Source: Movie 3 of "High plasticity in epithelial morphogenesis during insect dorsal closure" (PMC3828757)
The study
In dorsal closure, the left and right flanks of an insect embryo extend to the dorsal midline and replace the extraembryonic tissue covering the yolk. Tribolium has two such tissues, serosa and amnion. The authors describe closure in wild type and after RNAi for Tc-zen1, which removes serosal identity.

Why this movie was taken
It is part of the wild-type description, in dorsal view, unlabelled by tracking. The embryo carries a ubiquitous nuclear-GFP transgene, so nuclei appear bright (greyscale). Serosal nuclei are large and bright, amniotic nuclei small and faint, epidermal nuclei closely packed. The vitelline membrane is autofluorescent. Single panel, anterior left. Each frame is a maximum-intensity projection (5 µm steps, 55 µm stack), every 5 min at 25 °C; the clock runs from 0 to 525 min. It starts with the serosa already gathered dorsally. Scale bar 100 µm.

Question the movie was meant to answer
How do the serosa, amnion and epidermal flanks each move and change over time on the dorsal side, and do these movements differ between tissues or regions?

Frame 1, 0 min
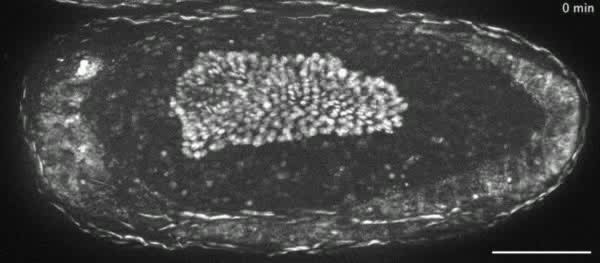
The serosa has already withdrawn from around the embryo and stands as a compact sheet on the dorsal yolk, roughly 230 µm long, with closure still ahead. Its large, bright nuclei are packed almost against one another, and their size fits the polyploidy known for this tissue. In other work on Tribolium, the serosa, which once enclosed the whole egg, ruptures ventrally with the amnion and contracts dorsally, drawing the attached amnion over the yolk. The crowding here is therefore probably the result of cell bodies shrinking in area and becoming taller, not of proliferation.

The amnion fills the ground between serosa and embryo, its small, faint nuclei widely scattered, which suggests thin, spread cells acting as a provisional yolk cover. The embryo's densely nucleated tissue still lies at the periphery: head tissue anteriorly, abdominal epidermis curving around the posterior pole, and flanks low along the sides. The dorsal opening is thus nearly the full length of the egg.

The serosa is broader anteriorly and tapers posteriorly, so tissue geometry already differs along the axis. The movie will test whether serosal compaction, amniotic movement and flank advance are coupled or separately timed, and whether regions behave differently. One still frame cannot show which tissue pulls or pushes.

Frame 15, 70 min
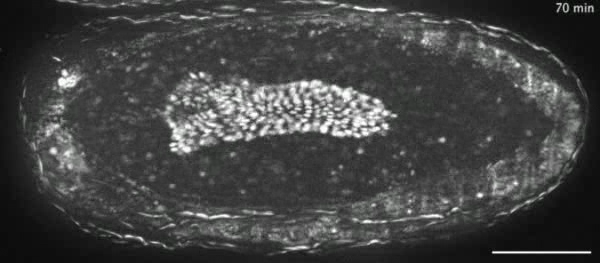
The serosa is still compacting, and strongly directionally: its mid-trunk width falls from about 90 to 53 µm while its length stays near 240 µm. Narrowing is fairly steady to about 60 min, smoothing the stepped margin by about 35 min. The anterior end narrows less, so a waist appears behind it by 60–70 min. Nuclei remain tightly packed, many central ones slender, consistent with cells losing surface area and becoming columnar. Actomyosin contraction probably contributes, but neighbour exchange or nuclei moving out of view could too.

The amnion follows the retreating serosal edge. On the side where that edge moves most, amniotic nuclei beside the anterior half travel about 20 µm with it, roughly twice as far as the epidermis outside them, so the attached amnion is probably drawn inward and stretched on its flank side. On the other side serosal edge, amnion and flank each move only 5–8 µm, so a slight roll may explain part of this asymmetry. Head tissue withdraws anteriorly. The mid-trunk flanks have nevertheless come roughly 20 µm closer together, about half the serosa's loss of width, so flank convergence already accompanies serosal compaction.

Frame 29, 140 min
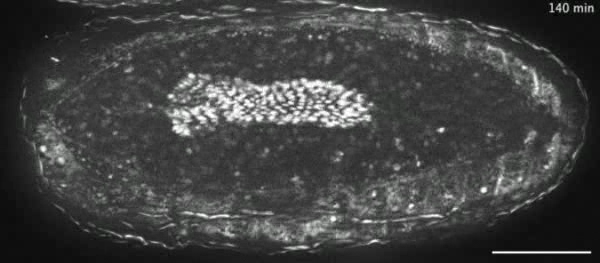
The serosa's compaction changes axis: mid-trunk narrowing slows to about a third of its earlier rate (about 52 to 40–45 µm), while length, almost constant before, falls from about 240 to 210 µm. Most shortening comes after about 105 min, when the posterior tip retreats and blunts while the anterior edge stays put. The flared anterior end also narrows, from roughly 80 to 65 µm, so the waist becomes less marked. Nuclei stay crowded, and slender central ones persist, consistent with cells continuing to lose surface area; I see no obvious loss of nuclei to explain it. The contraction is probably now directed along the axis, perhaps because the narrowed trunk resists further squeezing.

The amnion is not simply towed along by the tip: amniotic nuclei some 45 µm behind it hold their position along the axis while the tip withdraws 20–25 µm, so the amnion between probably stretches. One flank's epidermis advances along the trunk, by about 15–20 µm, while the opposite flank gains only about 5 µm, and the serosa shifts away from the advancing flank, so slight rolling remains possible. Abdominal epidermis from both sides moves backward and inward, narrowing the posterior opening as the tissue at the rim passes from view. One head cluster also disappears from view.

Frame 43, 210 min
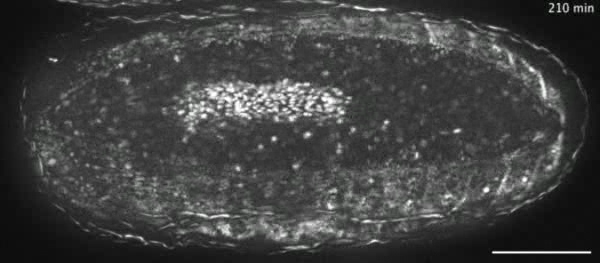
The serosa keeps shortening from its posterior tip, and its anterior end now changes state too. Overall length falls from about 210 to 180 µm, while the trunk narrows only slightly, to about 35–40 µm. From about 185 min the flared anterior lobes dim and fragment into smaller, separated nuclei, and by 210 min finer nuclei with dark gaps fill much of the sheet. The cells are probably beginning to sink toward the yolk, starting at the anterior lobes, with nuclei shifting deeper within tall cells. Nuclear condensation is an alternative; a projection cannot separate these.

The embryo keeps converging: one flank's epidermis advances about 15 µm at mid-trunk, extending its front anteriorly, while the opposite flank edges inward by about 7 µm. Because both advance, rolling alone cannot explain it. The abdominal rims nearly meet at the posterior pole, suggesting that closure starts there. The amnion loses exposed area along the flanks, and its nuclei beside the advancing flank shift inward with it. Behind the serosal tip, amniotic nuclei still hold their position along the axis, so the ground between them and the tip keeps widening. Bright spots appearing within the amnion's territory could be amniotic or yolk nuclei.

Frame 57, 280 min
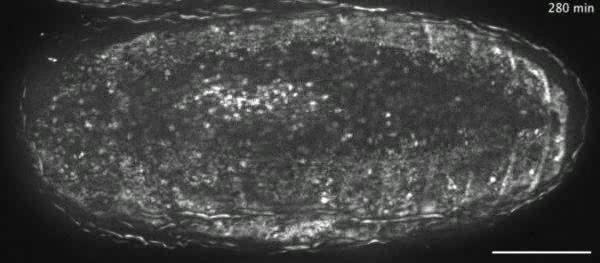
The serosa has gone from compacting to disappearing from the dorsal surface, probably by sinking into the yolk as a dorsal organ, as known from other Tribolium work. It shortens from about 180 to 155 µm. A notch appears in one lateral margin by 235 min, the posterior end thins from about 245 min, and by 280 min only a patchy anterior-central core remains. The anterior lobes dimmed first, but this core outlasts the posterior part. Nuclei vanish while the mid-trunk flanks are still about 100 µm apart, so epidermis is not covering them. Descent beyond the imaged depth fits best, though degeneration could contribute.

The embryo advances most anteriorly, where the flanks move obliquely, inward and toward the head, by some 20–25 µm each, and denser tissue fills the head end. Anterior amniotic nuclei travel the same way, so amnion and flank epidermis there probably move as one connected sheet and the amnion may be crowding behind the head. Farther back the flanks move almost straight inward, by about 7 and 13 µm at mid-trunk, medial amniotic nuclei stay nearly still, and the posterior gap is still open. Amnion probably closes over the sinking serosa, since faint, sparse nuclei lie around its remnant, but the projection does not resolve this.

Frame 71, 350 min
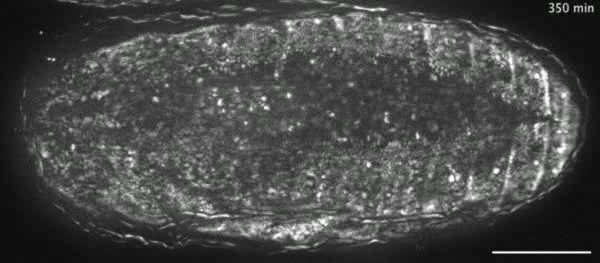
The serosa's last dorsal remnant is being lost while the embryo closes around it. The bright core still spans about 150 µm at 290 min, falls to about 80 µm by 305 min, then thins slowly to a few separated nuclei by 350 min. Half of its bright area goes in a single 5-min step near 300 min, when the neighbouring anterior tissue also changes pattern, so a small change in depth probably exaggerates that drop. The slower loss on either side is probably nuclei sinking below the imaged depth; degeneration remains possible.

The flanks converge from both sides. At mid-trunk each front gains about 8–10 µm, and in the posterior trunk about 10 and 17 µm. At the posterior pole the abdominal epidermis narrows the gap to a slit, with segmental furrows from the two sides almost meeting, which suggests zippering from that end. Anteriorly, finely nucleated tissue now surrounds the serosal site, probably epidermis moving over or beside amnion. The remaining trunk opening, about 80 µm wide, has sparse, faint nuclei and is probably still amnion-covered. Epidermal advance therefore continues after most serosa has left the surface.

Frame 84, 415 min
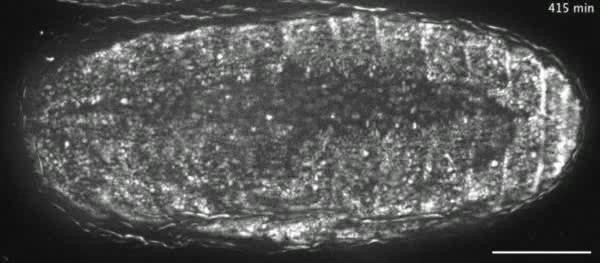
The embryo is now zippering shut at the posterior pole. The slit between the abdominal sides closes and the closure point advances about 25 µm anteriorly, much faster than in the previous hour; by about 395–415 min the last segmental furrows nearly meet across the midline. This supports the earlier zippering reading. Matching furrows suggest that segments pair with their counterparts, as in *Drosophila* closure, where filopodia are thought to help align segments (PMC6469929); no such protrusions are resolved here.

The trunk flanks keep pace. At mid-trunk each gains about 11 µm, leaving an opening of roughly 55–60 µm; farther back the gap falls from about 46 to 20 µm. Faint, rounded, spaced nuclei persist within it, and some can be followed from much earlier, so amnion probably still covers the yolk. Anteriorly, finely nucleated tissue fills in and the dark midline strip thins, so the opening also shrinks from the head end, although a general brightening of nuclei exaggerates this filling.

The last cluster of bright, probably serosal nuclei thins through 380 min and is almost gone by 415 min. Flank advance therefore does not slow without a visible serosal mass at the surface, but a sunken serosa or the amnion could still pull.

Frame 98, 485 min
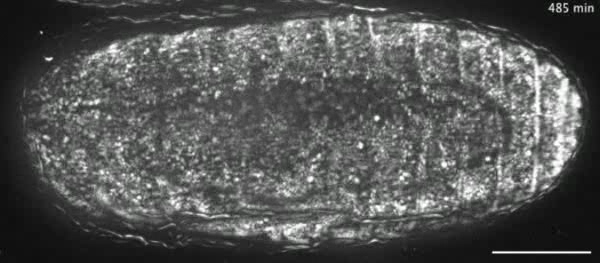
The embryo zips further shut at its posterior end, then the closure point stalls. The two abdominal sides meet from the last segmental furrow forward, moving the closure point roughly 15 µm anteriorly by about 440 min, with little further gain by 485 min. The furrow now runs unbroken across the midline, so the two halves of that segment have paired. A thin dark seam persists between them, so I cannot tell whether the epidermis has fused or only abutted. The ragged front smooths into a rounded rim, perhaps because tension builds along the epidermal edge, though no actin is labelled.

The trunk flanks keep converging, narrowing the mid-trunk opening to about 40 µm, some two-thirds of its former width, and dense tissue fills in from the head end. Just ahead of the posterior rim the flanks come within about 10 µm of each other. The finely nucleated tissue inside that rim is continuous with one flank, and nuclei near its edge can be followed back to that flank, so it is probably advancing epidermis, and the dark rim a groove or deeper band rather than the whole closure front. The remaining faint, spaced nuclei are probably amnion or underlying yolk. Closure remains incomplete, and the opening is widest at mid-trunk.

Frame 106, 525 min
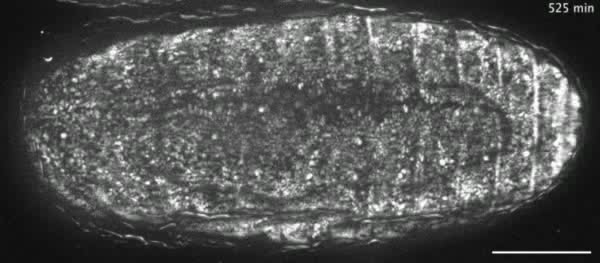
The embryo is still closing, at about 0.2 µm per minute at mid-trunk, and the progress is now in the trunk and anterior half rather than at the posterior pole. The posterior closure point and its rounded rim hold their position, and the thin seam between the paired abdominal sides persists, so the earlier stall continues and fusion remains unproven. At mid-trunk, the opening narrows from about 41 to 33 µm, and the dark, sparsely nucleated strip becomes shorter and narrower as fine nuclei encroach from its sides and from the head end, where the flanks are now only about 15 µm apart.

Epidermal flanks converging over the yolk explain most of this, because individual flank nuclei move inward; crowding amnion could contribute. Ahead of the still rim, epidermis of the two flanks nearly meets, so the dark rim is probably a groove that lingers after the flanks have come together, not the edge of a large gap.

No serosal mass reappears. Over the whole movie, flank convergence runs alongside serosal compaction and disappearance: more than half of it is done by 280 min, and it continues at a similar rate afterwards. The amnion probably provides the interim yolk cover, but its fate is unresolved, and closure is unfinished when recording ends.

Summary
The embryo replaces its extraembryonic yolk cover with its own epidermis in overlapping movements. At 0 min the serosa is already a crowded dorsal sheet, with sparse amniotic nuclei between it and the peripheral embryo. The serosa first narrows, mostly by 70 min. It then shortens, mainly after 105 min, as its posterior tip retreats toward a nearly stationary anterior edge. From about 185 min its nuclei dim and separate. The bright sheet breaks up by 280 min and is almost gone by 415 min, probably sinking into the yolk as a dorsal organ, as known from other *Tribolium* work.

The flanks converge throughout, one leading from about 70 min and the other catching up later. The mid-trunk gap shrinks at 0.2–0.35 µm per minute, from about 180 µm to about 100 µm at 280 min and 33 µm at 525 min. The abdominal sides zip together from the posterior pole, fastest at 350–440 min, and then the closure point stalls. The opening stays widest at mid-trunk and is incomplete at 525 min. The amnion probably covers the remaining yolk, but contraction forces and cell fates are not visible.

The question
The movie answers this largely for serosa and epidermis. The serosa compacts, shortens from its posterior end and disappears, whereas the flanks advance at a fairly even rate before, during and after its loss. Regions differ: anterior flanks move obliquely, inward and some 50–60 µm toward the head by 350 min, trunk flanks move almost straight inward, and abdominal epidermis first moves backward and inward to the posterior pole. The two flanks also advance unequally, though slight rolling may contribute early.

The amnion is answered in part. Beside the narrowing serosa its nuclei move inward with the serosal edge (0–70 min). Anterior nuclei then travel toward the head with the flank epidermis, while medial nuclei behind the serosal tip stay nearly still until about 280 min, so the amnion there probably stretches. Later its nuclei merge with others, and without membranes or depth its folding and fate cannot be followed.

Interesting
The serosa narrows before it shortens. This could reflect a switch in contractile direction, or a narrowed sheet resisting further squeezing. I am confident of the sequence, but not the cause. Live myosin and membrane imaging, with laser cuts along each axis, would test it.

The serosa's anterior edge stays nearly fixed while its posterior tip retreats, and an anterior-central core persists longest. Local attachment might set where the serosa sinks. Confidence is high for the asymmetry, low for attachment. Cutting the anterior boundary should release the edge if it is anchored; depth-resolved imaging would locate sinking.

Flank convergence keeps a similar pace while the serosa compacts, breaks up and vanishes. The flanks may therefore supply much of their own advance, or the amnion or sunken serosa may take over the pull. Other work finds that the serosa makes closure more robust and efficient (PMC4786423). I am fairly sure of the pace and unsure of the driver. Ablating the serosa at successive stages, or measuring flank speed in embryos without a serosa, would separate these.

